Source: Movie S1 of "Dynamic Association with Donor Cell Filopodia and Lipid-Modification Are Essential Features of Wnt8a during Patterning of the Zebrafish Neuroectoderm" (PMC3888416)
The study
The authors image fluorescently tagged Wnt8a, a secreted signalling protein that patterns the neural plate, in living zebrafish embryos. They ask how it gets from the cells that make it to the cells that receive it, and what conserved, putatively lipid-modified residues do.

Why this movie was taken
It belongs to the description of normal (non-mutant) Wnt8a in live tissue. Embryos are wild type, imaged at the animal pole at about 60–90% epiboly. Expression is mosaic (for mosaic expression, mRNA was injected into one blastomere at the 32–64-cell stage), so labelled producing cells lie among unlabelled neighbours, which appear dark. Green: Wnt8a-Venus. Red: RFP-GPI, marking the plasma membrane of the producing cells; yellow is overlap. Single panel, single confocal plane; the printed 4.00 µm is probably the z position (unsure). The white square marks a region with a filopodium of a producing cell; its position in the frame differs between first and last frames. Printed clock 0 to 474.18 s, 15 frames, about 34 s apart if evenly spaced. No scale bar.

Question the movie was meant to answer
Where is Wnt8a-Venus relative to the producing cells and their membrane protrusions, and does its position change over time?

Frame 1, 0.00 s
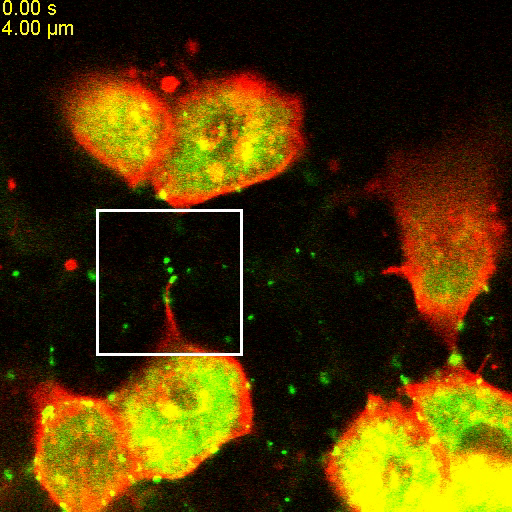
Epiblast cells at the animal pole are being used to follow Wnt8a from source to target. In other work, Wnts are lipid-modified in the ER by Porcupine, carried to the surface by Wntless and received by Frizzled and LRP6. In the normal embryo, Wnt8a comes from the margin and posteriorises the neural plate. Here injected clones make it, and the dark areas between them are mostly unlabelled cells that could receive it. The movie asks whether Wnt8a travels on protrusions, is released, or both.

The source cells are already loaded. Wnt8a-Venus fills their cytoplasm, and bright patches beside the darker, probably nuclear, region are likely Golgi or other secretory compartments. RFP-GPI outlines the cells, and Wnt8a also sits in discrete clusters along that membrane, so it is concentrated at particular sites on the surface.

One producer extends a thin filopodium into unlabelled territory, with Wnt8a on its shaft and at its visible tip. Two more puncta continue its line without detectable RFP-GPI; they may have been released, or sit on a stretch too thin or out of plane to see. Other puncta lie several micrometres or more, probably, from any producer, so Wnt8a has already spread, but one frame cannot show by which route.

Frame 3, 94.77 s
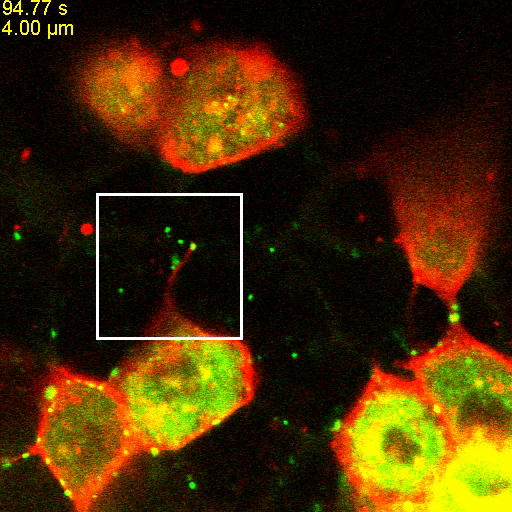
The producer's filopodium is active. Relative to its own cell body, which drifts with the tissue, its tip has swung sideways and the shaft looks slightly longer, most likely through actin remodelling. A Wnt8a-Venus punctum stays at the tip throughout, so Wnt8a moves with the protrusion.

The two puncta ahead of it now lie off the filopodium's line. The farther one has only followed the tissue, while the nearer one shifted partly toward the tip. This weakens the earlier idea that they sit on an unseen distal stretch; they may be bound to an unlabelled cell's surface, held by receptors or proteoglycans. The Wnt8a on the shaft now appears as a loose cluster just beside it. Release is possible, but I cannot be sure it is the same material.

A second producer now shows a process studded with Wnt8a, so this association is not unique, although the process may simply have entered the plane. The upper producers are dimming mainly because they are leaving focus.

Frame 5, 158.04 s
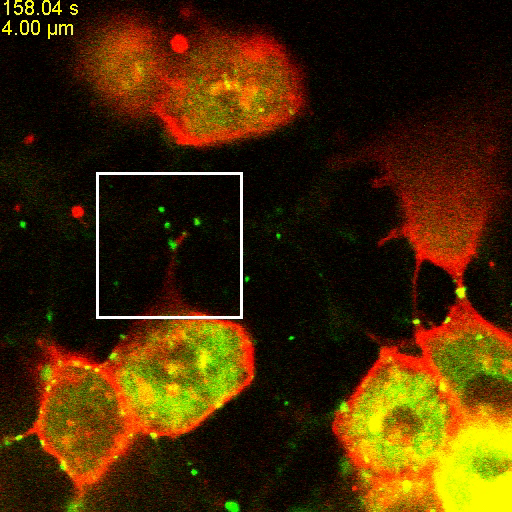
The producer's filopodium is parting from its tip Wnt8a. About 30 s earlier the punctum still abutted the shaft, with only a narrow break in RFP-GPI; now it has barely moved relative to the cell body, while the shaft stops clearly short, by about a tenth of the cell's width. The punctum still carries RFP-GPI of its own, well above equally bright free puncta, so it may have pinched off with some producer membrane, or remain joined by a thread too thin or out of plane to see. A much smaller Wnt8a punctum stays on the shortened tip, so the load is divided rather than released whole. The loose cluster has become compact and overlaps the shaft's bend, so my earlier suggestion that it had been released is weaker. The nearer free punctum moved away from the tip, so it is not being drawn in.

Elsewhere, an upper producer's thin process now runs continuously to a Wnt8a punctum at a neighbouring producer's surface, while two puncta on their thicker bridge have merged or overlapped. The same cell extends a short side protrusion without detectable Wnt8a, so not every protrusion is visibly loaded.

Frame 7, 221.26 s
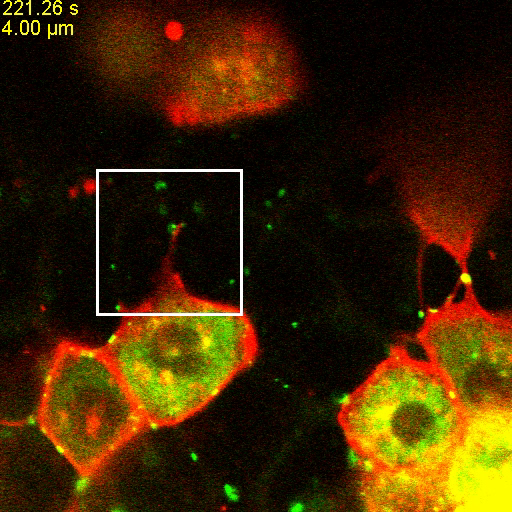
The filopodium has now more clearly parted from the Wnt8a that once sat at its tip. Its RFP-GPI shaft returned to sharp view, yet still ends short of that punctum and the gap has widened slightly, to about a seventh of the cell's width, so loss of focus is a weaker explanation. The punctum has dimmed and spread, and its RFP-GPI is no longer detectable above the level of free puncta; it is probably leaving the plane, so a thin out-of-plane link remains possible. Deposition on a target cell is plausible but unproven, because that cell's membrane is unlabelled.

The filopodium still carries Wnt8a. A small punctum stays at its new tip, and the shaft's cluster now lies just behind it: the membrane beyond the cluster has shortened, probably by actin-driven retraction, while the cluster itself shifted slightly outward.

The lower-left producer's process shows movement the other way: a punctum on it now sits close to the cell body, perhaps through membrane rearward flow or retraction. The upper producer's thin process and Wnt8a-rich bridge persist, while its unloaded side protrusion has retracted or left focus.

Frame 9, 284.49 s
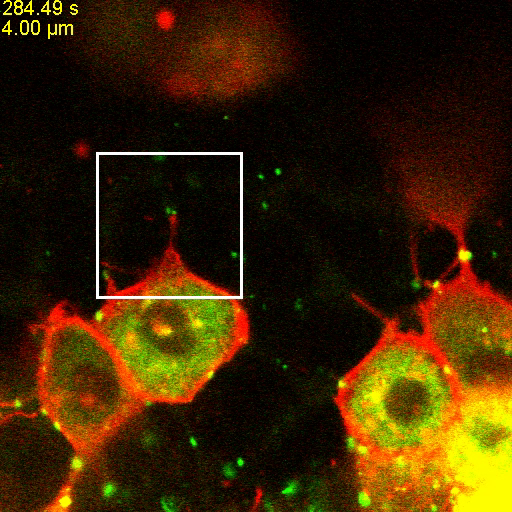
The producers keep remodelling their protrusions, and Wnt8a appears to be moved on some of them but not all. The main filopodium shortens further: its tip withdraws and its broad base advances slightly, probably through actin retraction and membrane spreading. The shaft cluster and the small punctum at the tip have drawn together, so two Wnt8a puncta now cap the end side by side. The free puncta ahead have dimmed but only follow the tissue; the growing gap fits deposition, though they may be leaving focus.

On the same cell's left shoulder, a punctum that lay near the surface now sits farther out, at the end of a short new RFP-GPI process. Outward carriage is the simplest reading, but the process may have met Wnt8a already outside. A longer, thinner process beside it has no clear Wnt8a punctum. The lower-right producer meanwhile extends a long, straight protrusion within about 30 s, also without a detectable punctum, so protrusion growth does not require visible loading.

At the lower-left producer, the punctum thought to be moving rearward is now farther from the body, so sustained rearward flow looks unlikely; two processes are visible there, and their owner is uncertain.

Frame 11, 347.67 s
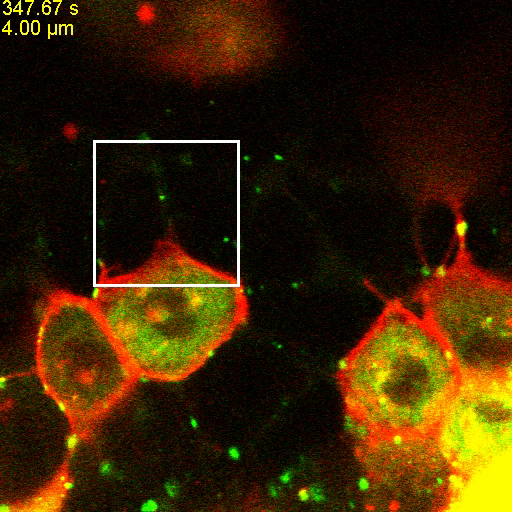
The main filopodium withdraws most of its shaft and now seems to be parting from a second load of Wnt8a. One punctum of the pair that capped its tip stays outside: it keeps pace with the cell body and the free puncta around it, while the RFP-GPI shaft shortens from about a quarter of the cell's width to a faint stub. The other has faded, and faint Wnt8a now lies on the stub, so some of the load probably went back with the membrane.

The outside punctum carries a little RFP-GPI, about twice what free puncta show for their Wnt8a. Either a piece of producer membrane came off with it, or a thread too thin or out of plane still joins it; a faint Wnt8a streak running through it toward the base would fit a thread, or a receiving cell's border. In other work, zebrafish cytonemes handed over Wnt5b-Ror2 together with a membrane marker (PMC10764289), but release is not proven here.

On the left shoulder, Wnt8a stays at the short process's tip without moving farther out, while the longer process beside it is lost from view. The lower-right producer's unloaded protrusion nearly holds its length for about 30 s, then shortens, probably by actin-driven retraction. The upper producer's bridge keeps its large Wnt8a cluster, so some loaded contacts outlast these short-lived protrusions.

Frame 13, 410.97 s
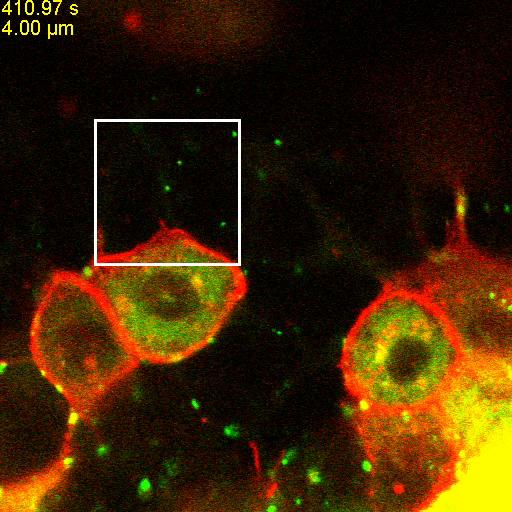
The main producer has now withdrawn almost all of its filopodium, and Wnt8a stays outside. The tapered base has become a blunt shoulder with a sharp, short RFP-GPI stub. The gap to the nearest punctum has widened a little, so loss of focus explains the separation less well.

Two Wnt8a puncta now lie ahead of the stub. They were close together about 30 s ago, and the outer one then moved away by roughly a seventh of the producer's width, while nearby free puncta barely moved. Both carry RFP-GPI, two to four times what most free puncta show for their Wnt8a, so they probably include producer membrane: small fragments that left with Wnt8a, or beads on a thread outside the plane. Either would make this Wnt8a mobile and weakens my idea that it is simply held in place. Whether they are the former capping pair is uncertain, because one of that pair had faded and a different punctum may have entered focus.

The lower-right producer loses its unloaded protrusion and rounds. The upper bridge's Wnt8a elongates but persists. Below, RFP-GPI processes appear beside a punctum that had looked free, a warning that some "free" Wnt8a may sit on out-of-plane membrane.

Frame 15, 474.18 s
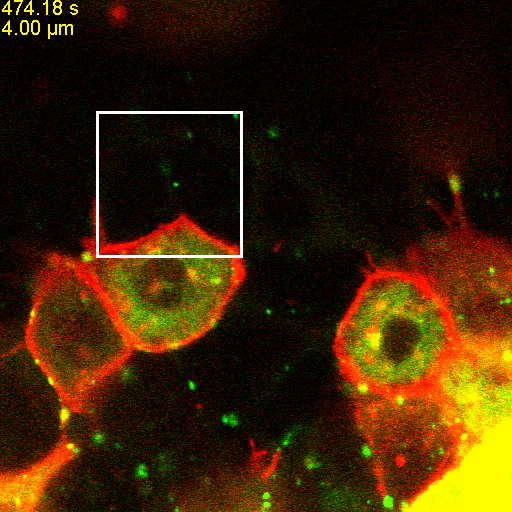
The main producer has finished withdrawing its filopodium: the stub is absorbed into a pointed, probably contractile or still protrusive apex, while Wnt8a stays outside. The gap to the nearest punctum has stopped widening, but the two puncta ahead keep separating, from roughly a fifth to a third of the producer's width apart. Both still show RFP-GPI above the level of free puncta, so producer membrane probably travels with them, as fragments or on an unseen thread. The outer one reaches the blurred Wnt8a shed earlier and can no longer be told from it, perhaps because both follow the same unlabelled cell. The inner one has also shifted relative to the cell.

Protrusions continue to form with and without detectable Wnt8a. Beside the loaded bridge, a thin side branch grows from the lower neighbour with a small Wnt8a punctum at its tip throughout, while the bridge process keeps its large cluster. The left-shoulder process lengthens as its Wnt8a fades, and the lower-right producer puts out new short spikes within about 30 s without a visible punctum. The RFP-GPI processes below still abut a Wnt8a streak.

Over the movie, Wnt8a is in producers, on some protrusions and beyond them. Its position changes; filopodial delivery is plausible, but transfer to, or signalling in, a target cell is not shown.

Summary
Producing cells load Wnt8a into secretory compartments (probably Golgi), gather it in clusters at their membrane, and place it on some thin protrusions; it is also found well beyond them. In other work, Wntless brings Wnt to the surface and Frizzled/LRP6 receives it, and zebrafish cytonemes carry Wnt8a at their tips to neighbouring cells (PMC6086664); none of the receiving machinery is visible here.

At 0 s the main producer's filopodium carried Wnt8a at its tip and shaft, with free puncta ahead. By 95 s it had swung sideways with its tip Wnt8a. From about 126 to 221 s the shaft parted from that punctum, which at first kept its own RFP-GPI, while a smaller Wnt8a punctum stayed on the tip. At 284 s this and the shaft cluster capped the shortened filopodium. As it withdrew (316–411 s), probably by actin remodelling, some Wnt8a stayed outside with a trace of RFP-GPI and some probably went back. Two such puncta kept shifting to the end.

Elsewhere, a bridge between two producers kept a large Wnt8a cluster, a side branch beside it grew with Wnt8a at its tip (411–474 s), and a protrusion without detectable Wnt8a grew by 284 s and was gone by 411 s. Focus drifted throughout, so some losses are uncertain.

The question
The movie answers this partly. It shows clearly that Wnt8a-Venus lies inside producers, in clusters along their RFP-GPI membrane, on some protrusions (0, 158 and 284 s) and among unlabelled cells several micrometres away, probably, from the visible producers (0 s onward). Its position also changes: Wnt8a moves with the filopodium by 95 s, then appears to separate from it in two steps (126–221 s and 316–411 s), apparently with some producer membrane.

The movie does not show how Wnt8a is handed over. One plane can miss a thin connecting membrane, receiving cells are unlabelled, and puncta were already distant at 0 s. Filopodial delivery is plausible for this one cell. Diffusion or other release remains possible for the rest; in Xenopus, most Wnt8 is bound to cell surfaces and a small part diffuses freely (PMC8139832).

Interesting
1. A large Wnt8a cluster persists on the bridge between two producers from 0 s to at least 411 s, and still caps a process at 474 s, when the upper cell is out of focus. The lower-left producer's contact with another labelled cell keeps a similar cluster from 189 s on. Such clusters may mark stable contacts that hold or exchange Wnt8a. Persistence is fairly sure; function is a guess. Test: photobleach the cluster, and label the two cells differently.

2. Some protrusions grow and retract without a detectable Wnt8a punctum (lower-right producer, 284–411 s), while a branch of its neighbour grows with one at its tip. Loading may therefore be selective or may affect lifetime. The difference is fairly sure; the sample is small. Test: measure lifetimes of loaded and unloaded protrusions in fast z-stacks.

3. Most free Wnt8a puncta lack RFP-GPI beyond bleed-through, but those left by the main filopodium carry two to six times as much for their Wnt8a at several times (158 s, 316–474 s). Tip fragments of producer membrane may therefore be one route out, and membrane-poor release another. The RFP-GPI excess is fairly sure; detachment is not, because a thread may lie out of plane. Other work saw a membrane marker pass over with Wnt5b-Ror2 from a zebrafish cytoneme (PMC10764289). Test: fast z-stacks with a second producer membrane marker, plus membrane, endosome and receptor labels in receiving cells.

